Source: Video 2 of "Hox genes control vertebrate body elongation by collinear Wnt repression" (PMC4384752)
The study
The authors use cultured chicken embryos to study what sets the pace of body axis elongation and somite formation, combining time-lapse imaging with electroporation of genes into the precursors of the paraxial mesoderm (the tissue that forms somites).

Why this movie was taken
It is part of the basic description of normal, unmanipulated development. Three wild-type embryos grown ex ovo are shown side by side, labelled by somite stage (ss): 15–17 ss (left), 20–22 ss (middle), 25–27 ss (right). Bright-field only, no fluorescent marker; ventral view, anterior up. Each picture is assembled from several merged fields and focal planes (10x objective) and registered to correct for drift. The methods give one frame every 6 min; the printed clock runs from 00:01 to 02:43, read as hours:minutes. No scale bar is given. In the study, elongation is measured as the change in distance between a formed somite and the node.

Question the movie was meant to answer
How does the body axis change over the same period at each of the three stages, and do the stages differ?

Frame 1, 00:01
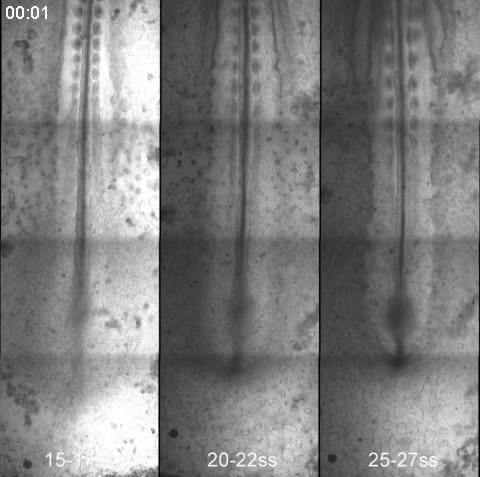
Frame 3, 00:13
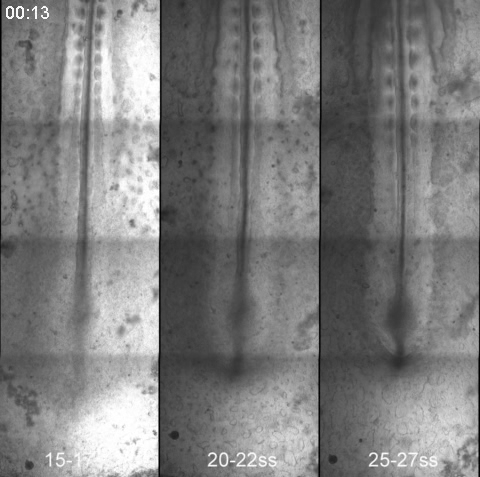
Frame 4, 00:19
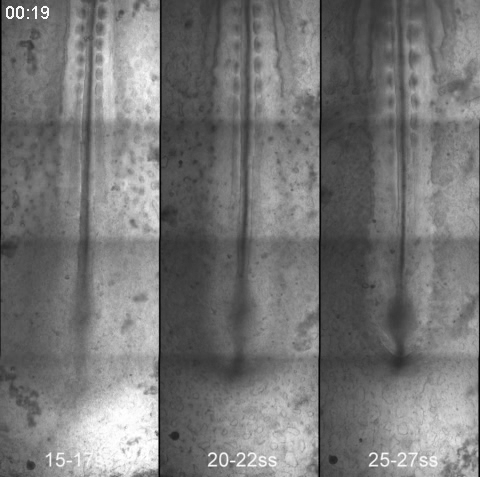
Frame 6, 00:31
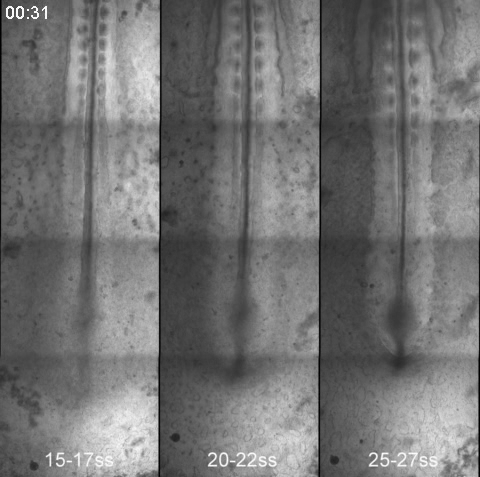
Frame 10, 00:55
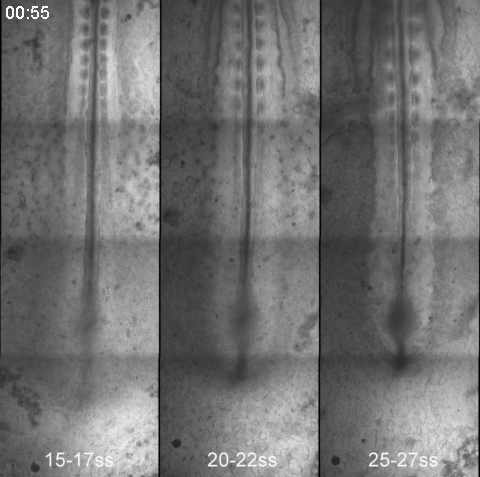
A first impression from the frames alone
Somites keep forming while posterior extension nearly stops, so the PSM is probably being used up. Seen: the swelling separates from the formed somites by only about half a somite length in 2 h 42 min, mostly in the first half. Over the same period a paraxial block behind the last clear pair rounds up on one side by about 01:43 and on the other by about 02:37. The two younger embryos lengthen by about 1.3–1.6 of their own somite lengths. Established: keeping PSM length constant needs about one somite length of growth per 90 min cycle, and chick PSM shrinks at later stages. Inference: supply and segmentation are uncoupled here, and the drop falls mainly between the 20–22 and 25–27 ss embryos instead of being spread evenly over the three stages. The block was already faint at 00:01, and there is one embryo per stage.

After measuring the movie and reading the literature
Tail growth slows while somites keep forming
The oldest of three chick embryos lengthens at roughly 40–60% of the speed of the two younger ones while body segments keep forming, as the source paper already states and plots, but this movie alone does not show the unsegmented tissue shrinking.

Two limits come first. This movie does not show the unsegmented tissue shrinking: its length is about 162 pixels at the start and 160 at the end, within error. And there is one embryo per stage, so it cannot tell a step from a smooth decline.

A chick embryo adds paraxial mesoderm at the tail and cuts somites from the front of the same tissue. If growth slows while cutting continues, the tissue should be used up. The first reader saw signs of this in the oldest embryo.

The slow growth is real in 1 of 1 embryo at 25–27 somites. Three ways of following the posterior swelling against formed somites give 11.4–13.8 pixels in 2 h 42 min, about 0.5–0.65 somite. Both younger embryos (2 of 2) grew more by every method: 22–33 pixels at 20–22 somites and 20–34 at 15–17. The oldest therefore grew at roughly 40–60% of their speed. The spread is large because the swelling is blurred, and the youngest panel jumps rigidly by 22 pixels at frames 18–19, where my first tracker failed. After correction, the reader's figures all lie within the measured ranges; I withdraw my earlier criticism of one. Its rate still appears to rise after the jump, so it is the least secure.

A pair of blocks sharpens behind the last clear pair in the oldest embryo, but the left one is already marked in frame 1. Segmentation continues; its pace was not measured. Cell supply cannot be seen in bright field.

In the one other movie opened, Video 1, growth per frame falls progressively from 5.2–6.9 pixels to about zero to two while further somites sharpen. The somite stage of that fall was not counted.

The source paper says this. It reports that elongation drops abruptly at the 25-somite stage, citing this video and 41 embryos, with near-constant somite formation. Figure 1A plots both speeds and 1B the falling PSM cell number; Figure 11 draws the crossing and loss of PSM size; Figure 8 and its first supplement show lower Wnt and FGF targets at 25 somites. The nearest other paper, PMC2836991, had found PSM length declining from HH14 in 105 embryos of HH10–24, without faster segmentation.

What remains is a halving of rate within the one oldest embryo as its tail tip moves toward the swelling. The tip itself gains almost nothing after frame 10, so the amount depends on the landmark. That is too thin to count as a finding. The main result is correct in direction and already published by the authors.

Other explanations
1. Registration or tracking artefact. Against: somite and swelling are compared in the same frame, and all methods agree on direction. For: methods disagree on size by up to about 40% in the younger embryos, and the left panel has a 22 px re-registration. About 5% for the direction.
2. Culture decline or individual difference of the single 25–27 ss embryo. For: its rate halves within the movie. Against: the paper reports the same drop (n = 41), and Video 1 slows too. About 10–15% as a contributor.
3. The swelling is a changing landmark rather than a fixed node. For: tip-to-somite distance gained only about 6 px, all by frame 10, against 12 px for swelling-to-somite; in Video 1 darkest point and template differ. It alters the size, and by the tip the slowing is stronger.
4. Smooth decline instead of a drop between 20–22 and 25–27 ss. For: Figure 1A falls at every step after 5–7 ss, Video 1 is progressive. Against: the paper's word 'abruptly'. Open in this movie.

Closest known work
PMC4384752 (source, opened): same movie, same comparison, same conclusion with more embryos. Nothing of the main claim is left as new.
PMC2836991 (opened): in 105 chick embryos of HH10–24 PSM length rises slightly to HH14 then falls, without faster segmentation. Same imbalance; staged embryos, not live rates.
PMC3484059 (opened): chick PSM lengthens then shortens after tail bud formation; concerns later axis termination.
PMC6769302 (opened): theory of PSM length as growth minus segmentation.
PMC11466625 (opened): elongation speed and cell density at HH10–12; not the late drop.

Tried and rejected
Withdrawn from the first version: that the reader's lower figure for the young embryo was probably wrong, and that my tracker had slipped exactly one somite. Its search range was simply too short (±14 against 22 px), and the template method later gave 20–25 px. A check values for the 15–17 ss embryo after frame 18 are not used, and a check values for it are replaced by a check.
Raw dark-area profiles were too noisy. Left-background matching at the jump failed (NCC 0.16–0.32). Automatic somite boundaries were unreliable near the fixed tile seams, y=122 and 242. Whole-pixel tracking of Video 1 was replaced by sub-pixel, which made the fall look more gradual; its darkest-point track reached the search limit late.

